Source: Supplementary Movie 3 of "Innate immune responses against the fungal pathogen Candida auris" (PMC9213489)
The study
The authors compare how host cells respond to two yeast-like fungal pathogens, Candida auris (strain BJCA001) and Candida albicans (strain SC5314), in cell culture and in mice, and examine the fungal cell wall.

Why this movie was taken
It is one of a series in which live fungus is filmed together with different human epithelial or endothelial cell lines. Here C. auris is co-incubated with HaCaT cells, a human skin keratinocyte line; a companion movie shows C. albicans with the same line. Single greyscale panel, apparently label-free transmitted light (the exact mode is not stated); no colour marker is described. Total time 5 h; the film plays at 20 frames/s, 1 s of video being 20 min, so frames are 1 min apart. The general live-imaging method gives ×63 or ×100 magnification; the ratio of fungus to host cells in this movie is not stated. No scale bar or clock is visible in the two frames checked.

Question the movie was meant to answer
How do C. auris cells and HaCaT cells interact over 5 h, and are fungal cells taken up by the host cells?

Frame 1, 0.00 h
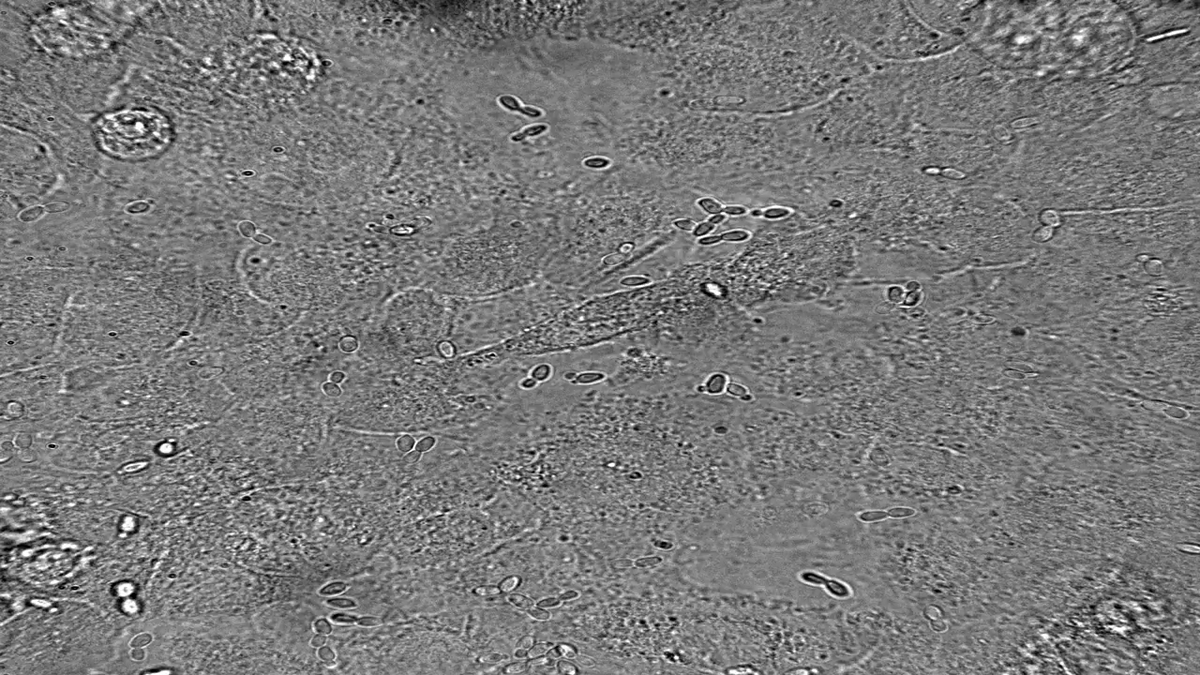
Two living partners share this dish: HaCaT keratinocytes, which model the skin barrier, and *Candida auris*, a budding yeast that colonises skin. Keratinocytes are not professional phagocytes, but they can sense fungal wall components and, in other epithelial systems, engulf *Candida* through actin-driven membrane remodelling. *C. albicans* promotes this uptake, and also penetrates cells actively, largely by forming hyphae; *C. auris* usually stays in the yeast form. The experiment therefore asks whether yeast cells of *C. auris* adhere to keratinocytes, are taken up or harm them, or simply multiply alongside them.

At the start, most keratinocytes are attached and spread so thinly that their granular, organelle-rich cytoplasm grades into smooth, flat margins, with fine ridges that are probably cell borders or folds. A few are rounded and coarsely granular, perhaps dividing, poorly attached or dying; one frame cannot say which. The fungus is scattered as single ovals, mother–bud pairs and small clusters, with no evident hyphae. The many buds suggest that the inoculum was growing, although attached daughters alone do not prove active division. Many yeasts overlie host cells in projection, but this contrast cannot separate yeasts above, beneath or inside a keratinocyte, so uptake is not yet established.

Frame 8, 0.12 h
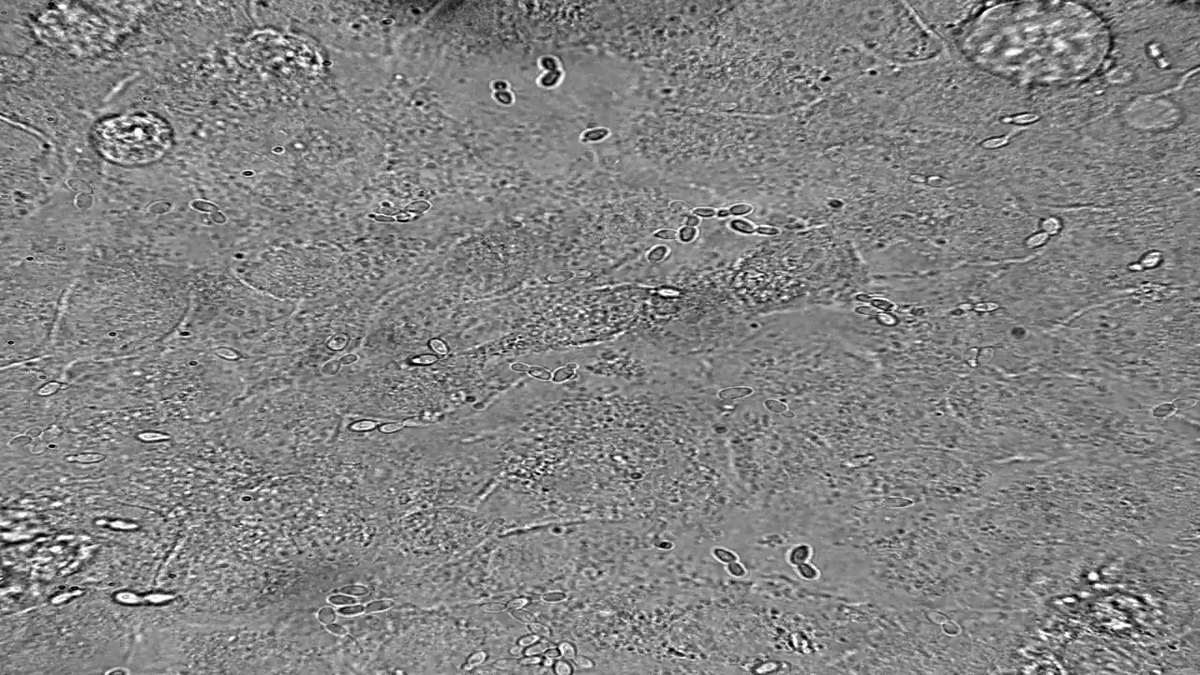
The yeasts are still loosely held: over these seven minutes they drift and tumble over keratinocytes that mostly stay in place. *C. auris* has no motility machinery, so medium currents, thermal jostling and movement of the surface beneath probably drive this. Neighbouring yeasts turn and shift independently. Beside the granular, rounded cell, one yeast tips from end-on to lying flat within a minute, a reorientation rather than elongation. A nearby mother–bud pair swings round as a unit, so the two remain joined. This freedom argues against firm adhesion or tight engulfment of these yeasts, although one in a roomy vacuole could also turn.

More ovals become visible in some clusters, but budding takes far longer than minutes; yeasts settling into focus or rearranging explain it better. No hyphae appear. The elongated central keratinocyte loses its clear spindle outline, probably by reshaping its edges, while a large rounded cell gains a sharper border, through rounding or focus. Neither change can be tied to fungal contact.

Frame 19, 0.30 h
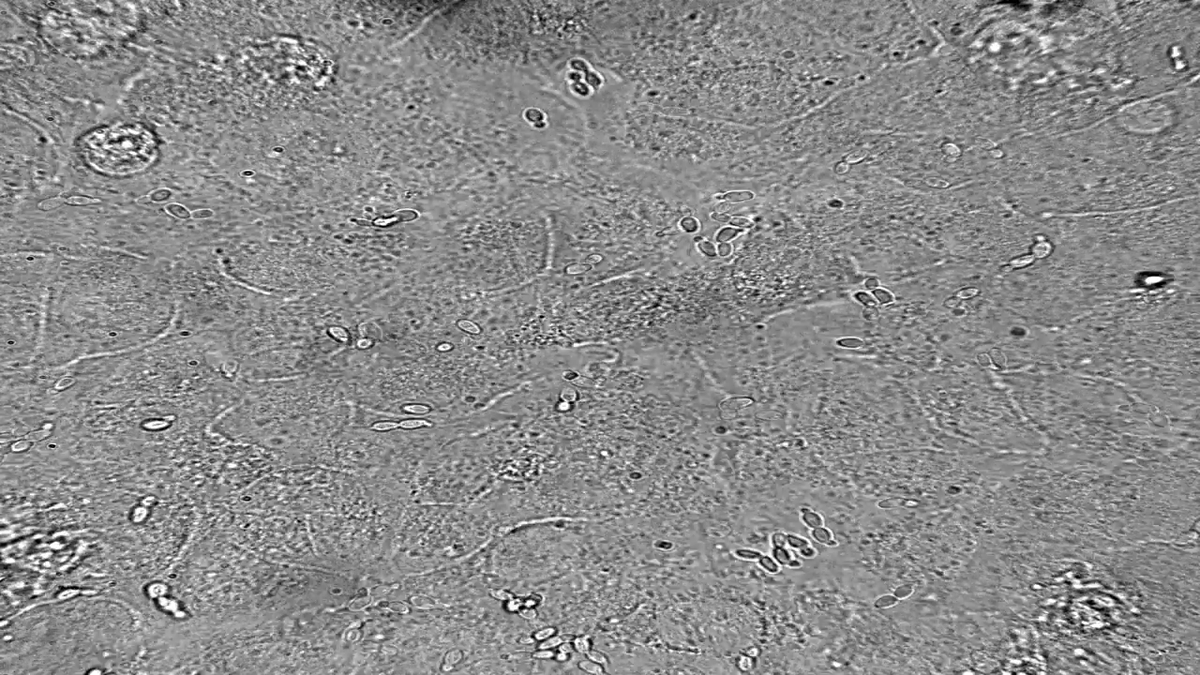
The yeasts are now sorting into mobile and retained cells. In the lower centre, two mother–bud pairs become a clump of several pairs within about ten minutes, far faster than budding allows, so cells must be drifting or settling in and lodging together. Two groups near the top similarly come together. Weak cell–cell adhesion could hold such clumps, but they might also collect in dips between keratinocytes.

By contrast, a V-shaped yeast pair on the right stays beside a keratinocyte ridge throughout, and a small group at the edge of a granular cell rearranges with little net travel. Local attachment or trapping is likely; no membrane visibly closes around them.

The keratinocytes reshape more slowly. The ridge beside the V-shaped pair lengthens early, then persists, probably an actin-supported fold or shifting cell border. Its proximity does not show that yeast contact triggered it. The large rounded cell loses its sharp outline, so its earlier border change was not lasting rounding; partial spreading or focus could explain both. No hyphae or uptake are evident.

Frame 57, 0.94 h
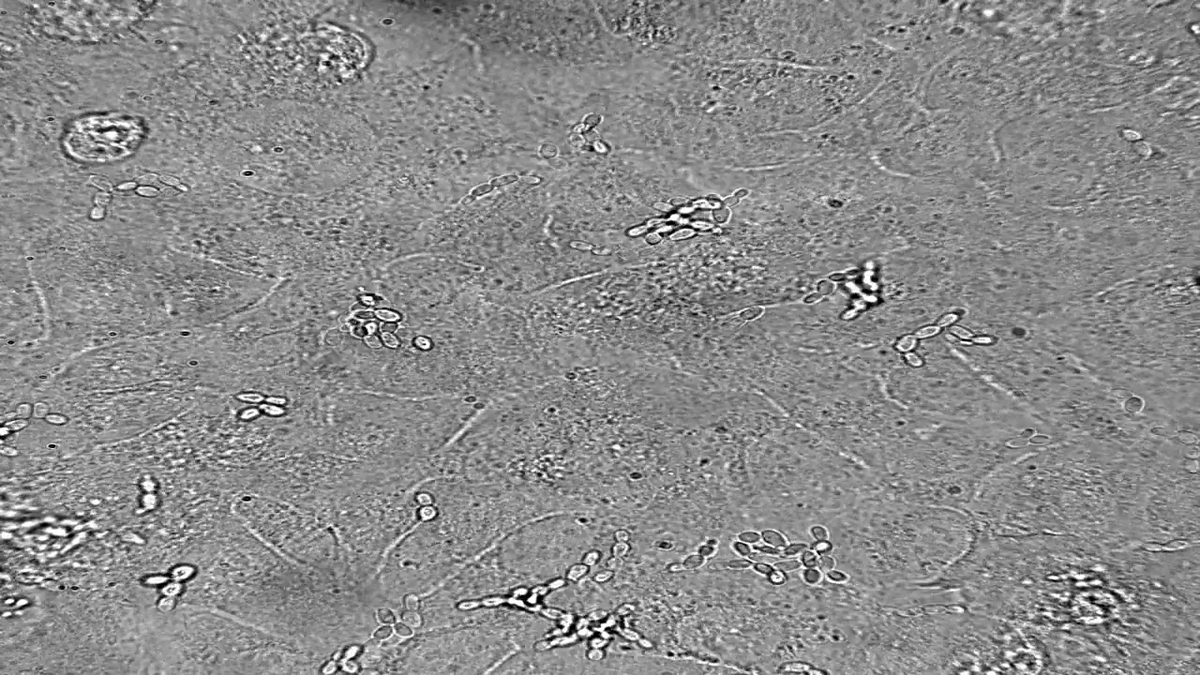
*C. auris* is now building aggregates, mainly by yeast groups meeting and staying together. Near the left side, two mother–bud pairs drift close and join within about six minutes, then remain a compact four-cell group, so this gain is assembly, not budding. Larger clusters likewise gather over the granular central keratinocyte and near the lower edge, where yeasts appear stacked. Wall adhesins or surface hydrophobicity probably help them hold together.

Growth contributes too: a nearly stationary lower-left group goes stepwise from a mother–bud pair at 0.30 h to at least four joined cells, as budding would produce, though reorientation could reveal a hidden daughter.

Retention varies. The lower-right clump loses members before enlarging again, so its earlier assembly was not firm adhesion. The V-shaped pair is held better: it swings about a cell length off its ridge near 0.6 h, is back by about 0.7 h, shows a third cell by 0.85 h, and is met there by a drifting chain by 0.94 h. A loose local tether or a trap would allow this; tight engulfment would not.

Keratinocyte ridges keep remodelling, including away from yeasts, so this looks like ordinary edge movement rather than a fungal response. The fungus remains yeast-form, with no clear engulfment or widespread host-cell damage.

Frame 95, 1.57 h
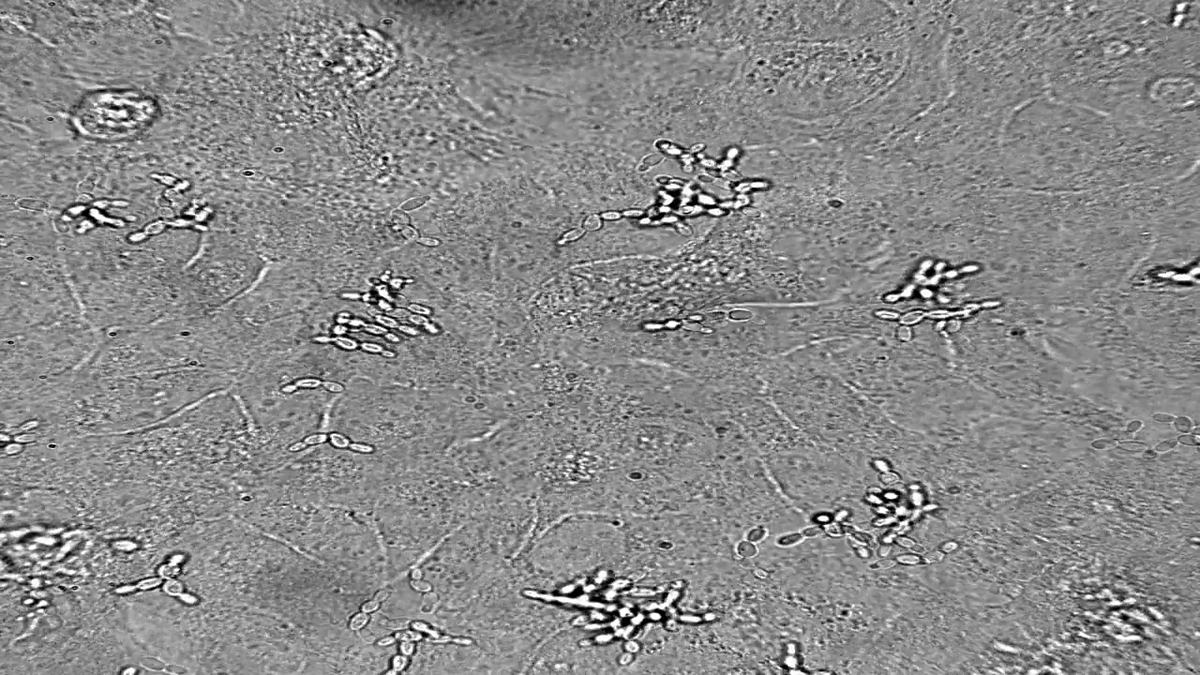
*C. auris* is thickening its aggregates into piles, probably through growth, incomplete separation and capture of passing groups. The flat lower-right sheet folds up into a stacked clump between about 1.0 and 1.5 h, and the left-of-centre cluster becomes several near-parallel chains of ovals. Chains of three or four cells suggest that daughters often stay joined after budding, as in aggregating *C. auris* strains. They remain constricted between cells, so these are not hyphae. Fast gains, such as the groups appearing beside the upper-left rounded keratinocyte, are better explained by arrival.

Small groups remain loose: the four-cell group described earlier appears to split into two pairs by 1.15 h, so its joining was not lasting.

One chain stays along the ridge beneath the granular central keratinocyte, tips and turns, and briefly meets a hooked part of the ridge at 1.47 h. This could be membrane contact or chance overlap, but the chain then lies free of the hook, so uptake is not shown. Keratinocytes keep remodelling their edges without obvious new damage.

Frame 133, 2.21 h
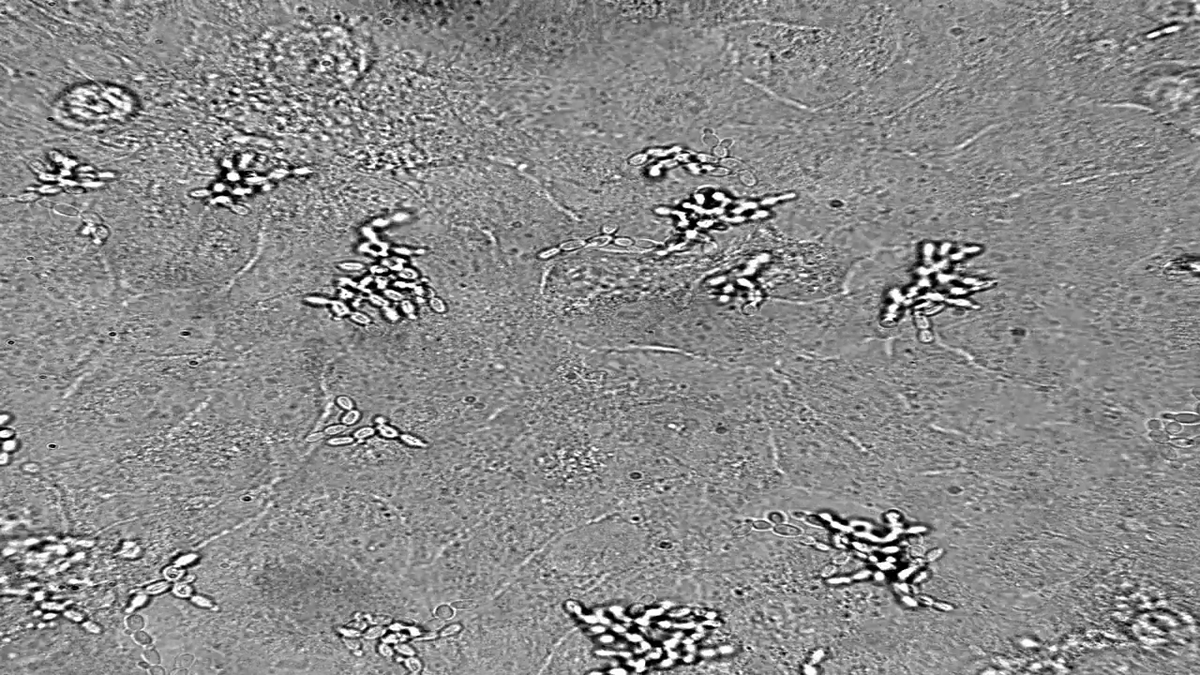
*C. auris* is consolidating into fewer, denser aggregates by capture and probably continued budding with incomplete separation. At lower right, a few yeasts beside the big clump edge nearer over half an hour and lie against its protruding chain by about 2.1 h, while the clump compacts. Left of centre, the near-parallel chains crowd into a branched pile. Gradual enlargement of several groups fits growth, although unstacking could reveal hidden cells. Cohesion is still partial: the upper central aggregate separates into two groups between 2.11 and 2.21 h.

The chain along the central ridge swings nearly upright by 1.79 h, then across the ridge's end, becoming a branched cluster over the granular keratinocyte. Staying near that end through such turning suggests a local tether or trap, possibly membrane adhesion. Its free rotation argues against tight engulfment, and overlap cannot establish uptake.

The upper-left keratinocytes change most: their cytoplasm turns coarsely granular over a widening area, with granule contrast rising about one and a half-fold while cytoplasm at mid-field hardly changes. Local thickening, partial retraction or injury could do this; yeasts lie only at its edge, so a fungal cause is unproven. Elsewhere ridges keep remodelling both near and away from yeasts, without evident host-cell loss. The fungus still forms constricted chains, not hyphae.

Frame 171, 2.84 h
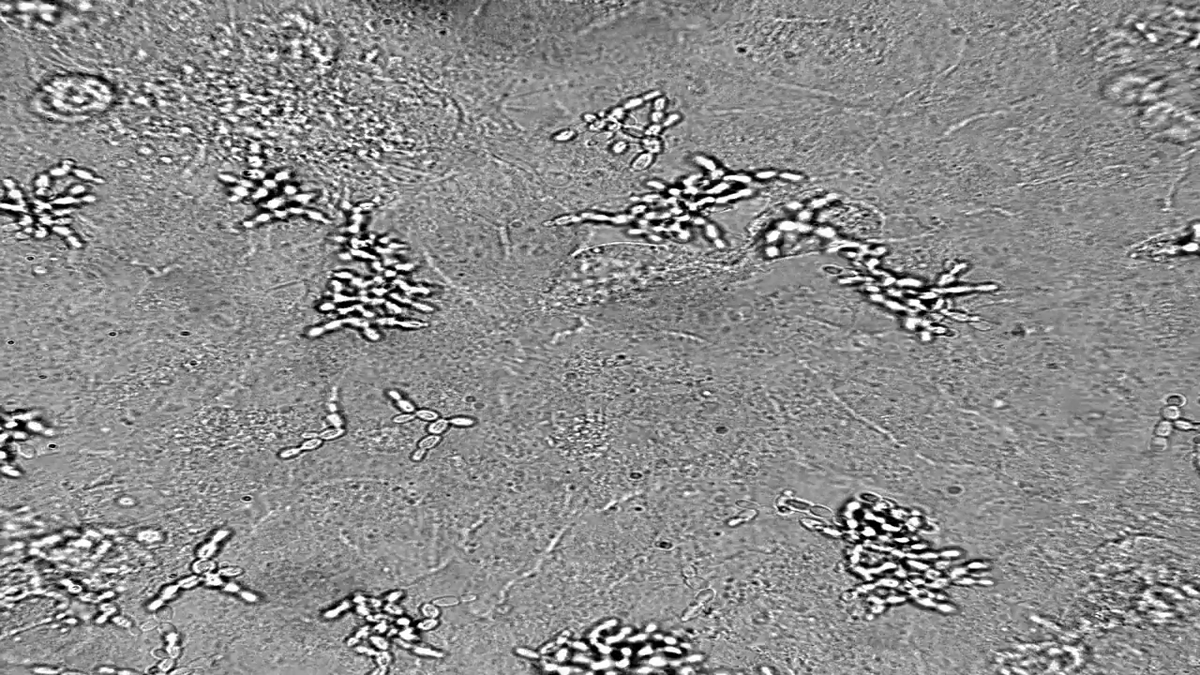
*C. auris* is linking neighbouring aggregates while small groups probably keep budding. The branched cluster over the granular central keratinocyte tips and shifts toward that cell's right-hand end, and by 2.74–2.84 h it meets the right-hand aggregate, whose near edge has also reached toward it. The local tether suggested earlier was therefore loose or temporary. Likewise, the gap between the left-of-centre pile and its upper-left neighbour almost closes, probably through both growth and drift.

The smaller groups give cleaner evidence of growth. A loose group left of centre separates into two by 2.31 h; its daughters then stay nearby as a bent chain beside a ridge and a branched star, and both appear to gain cells gradually. Their branching, constricted form fits budding with incomplete separation, not hyphae.

A chain separates from the lower-right clump by 2.42 h, then comes back alongside it, so cohesion remains reversible. Keratinocyte outlines curve around the central cluster at 2.84 h, but overlap could explain this; uptake remains unproven, and no widespread host-cell loss is evident.

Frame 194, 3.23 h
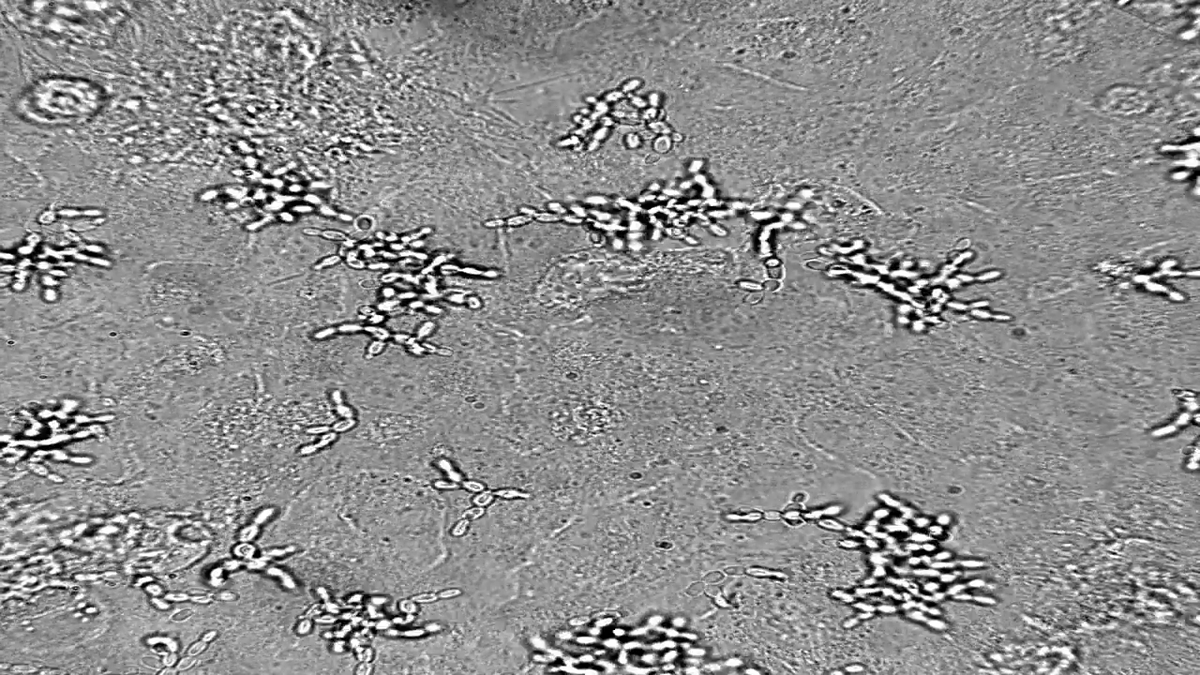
*C. auris* is exchanging partners between aggregates, which shows that whole groups bind each other more weakly than the cells within a branch. The cluster over the granular central keratinocyte swings away from its right-hand neighbour, leaving a clear gap by 3.04 h, and lodges against the upper central aggregate. It touches the right-hand aggregate again by about 3.13 h and is apart once more by 3.23 h, so the link noted at 2.84 h comes and goes. As the cluster moves, it shifts relative to the curved keratinocyte outline, part of which remains behind, so that outline was probably an overlapping edge rather than an engulfing cup.

The small branched star drifts and tumbles, appearing nearly flattened at 3.04 h, yet keeps its branches. Such coherence supports daughters staying joined after budding. The bent chain instead stays by its keratinocyte ridge, so retention varies locally.

At lower right, a long constricted chain projects from the clump by 3.04 h. It appears too fast for budding: a small free group beside the clump turns and docks against its edge within minutes. It is not a hypha. Uptake and new host-cell damage remain unproven.

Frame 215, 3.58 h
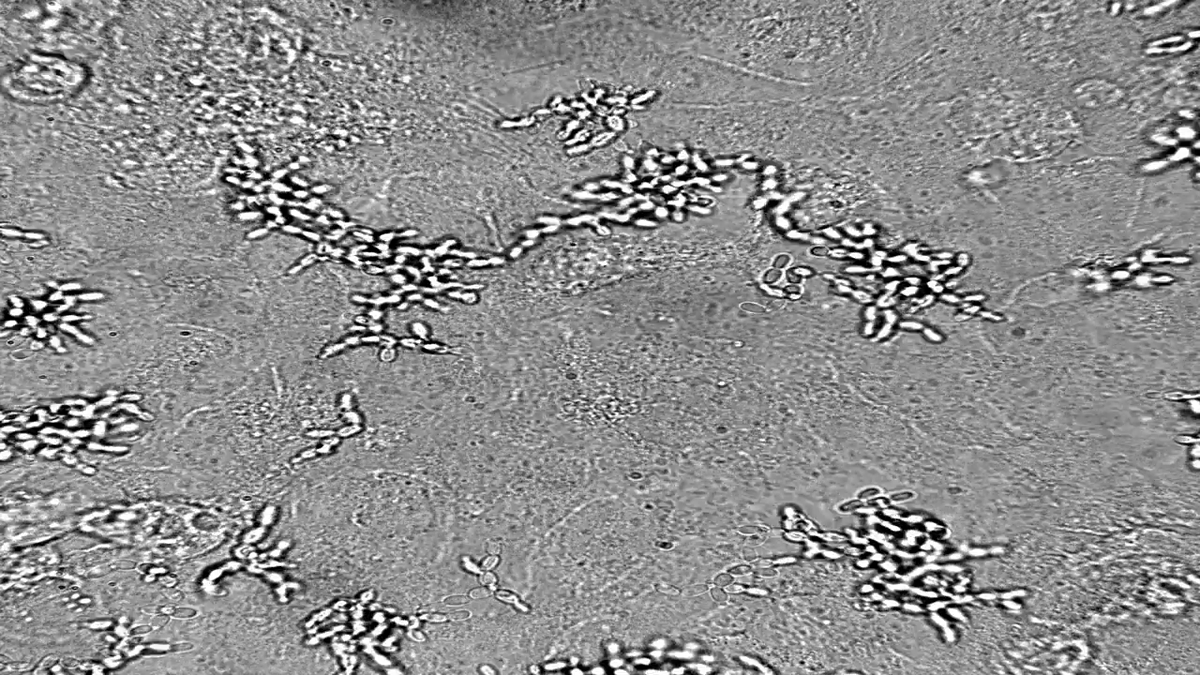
*C. auris* is now joining its aggregates into an almost continuous network, mainly by bridging through their projecting arms. The upper-left aggregate closes on the left-of-centre pile by about 3.41 h. The central aggregate's long left arm meets that pile only by 3.58 h. On its other side, a branch links it to the right-hand aggregate, with the connection opening around 3.41 h and re-forming by 3.46 h. Such rapid, reversible changes point to drift and weak contact rather than new budding, although earlier growth probably supplied the chains that now span the gaps.

The small branched star turns and moves away from its starting place, showing fewer arms, so it remains poorly anchored, while the bent chain holds its place beside the ridge.

Between the left-hand aggregates, a keratinocyte raises a thin curved ridge around 3.41–3.51 h that then fades, probably a transient actin ruffle. It encloses no yeast, so it shows continuing edge activity but not uptake. No hyphae or obvious new host-cell damage appear.

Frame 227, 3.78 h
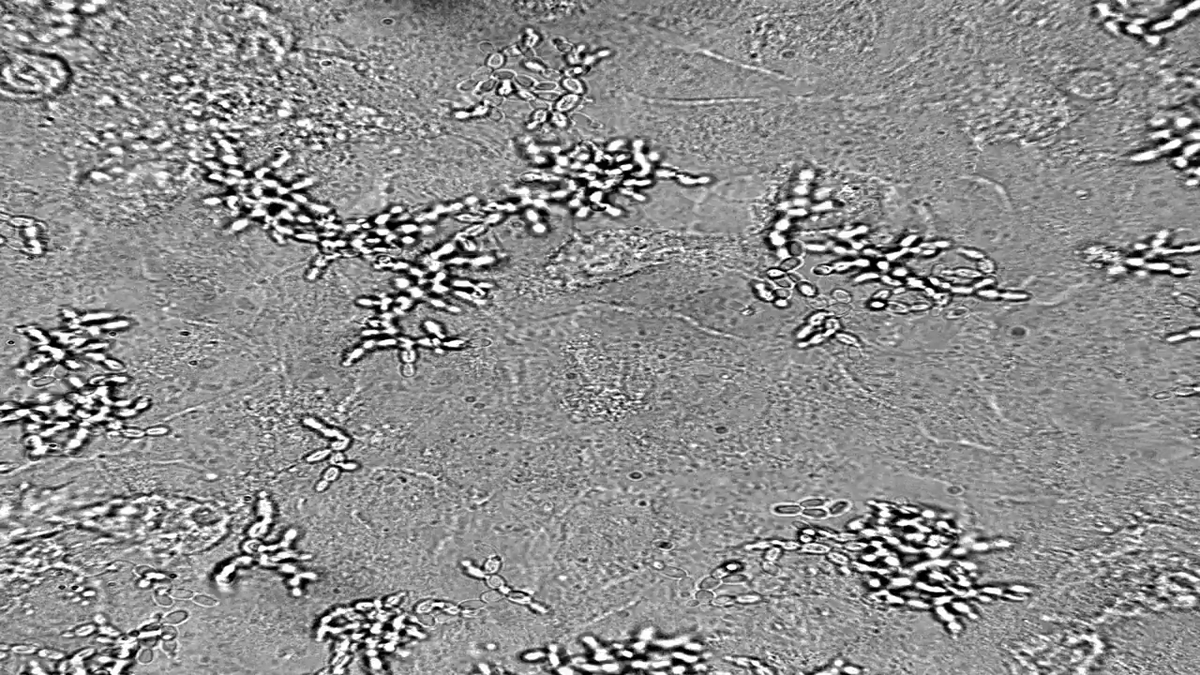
*C. auris* is breaking and remaking its network as whole branched clusters swing about, so the near-continuous network at 3.58 h was not a stable structure. The central aggregate loses its left-hand contact by 3.61 h, then swings back and lies broadly against the left-of-centre pile by 3.78 h. Its right-hand bridge also opens, nearly closes again, and finally gives way to a wide gap. At the left edge, two aggregates instead draw together until their arms touch.

The upper central aggregate opens within minutes into a loose array of ovals and short chains, while the right-hand aggregate exposes separate peripheral groups. Budding could not add so many cells this quickly; stacked branches are probably tipping flat and revealing daughters already present. The bent chain pivots near its ridge, so it is retained but not rigidly fixed.

Beneath the granular central keratinocyte, a thin ridge becomes visible by 3.75 h without enclosing yeast, probably a membrane fold or edge. No uptake, hyphae or clear new host-cell damage is evident.

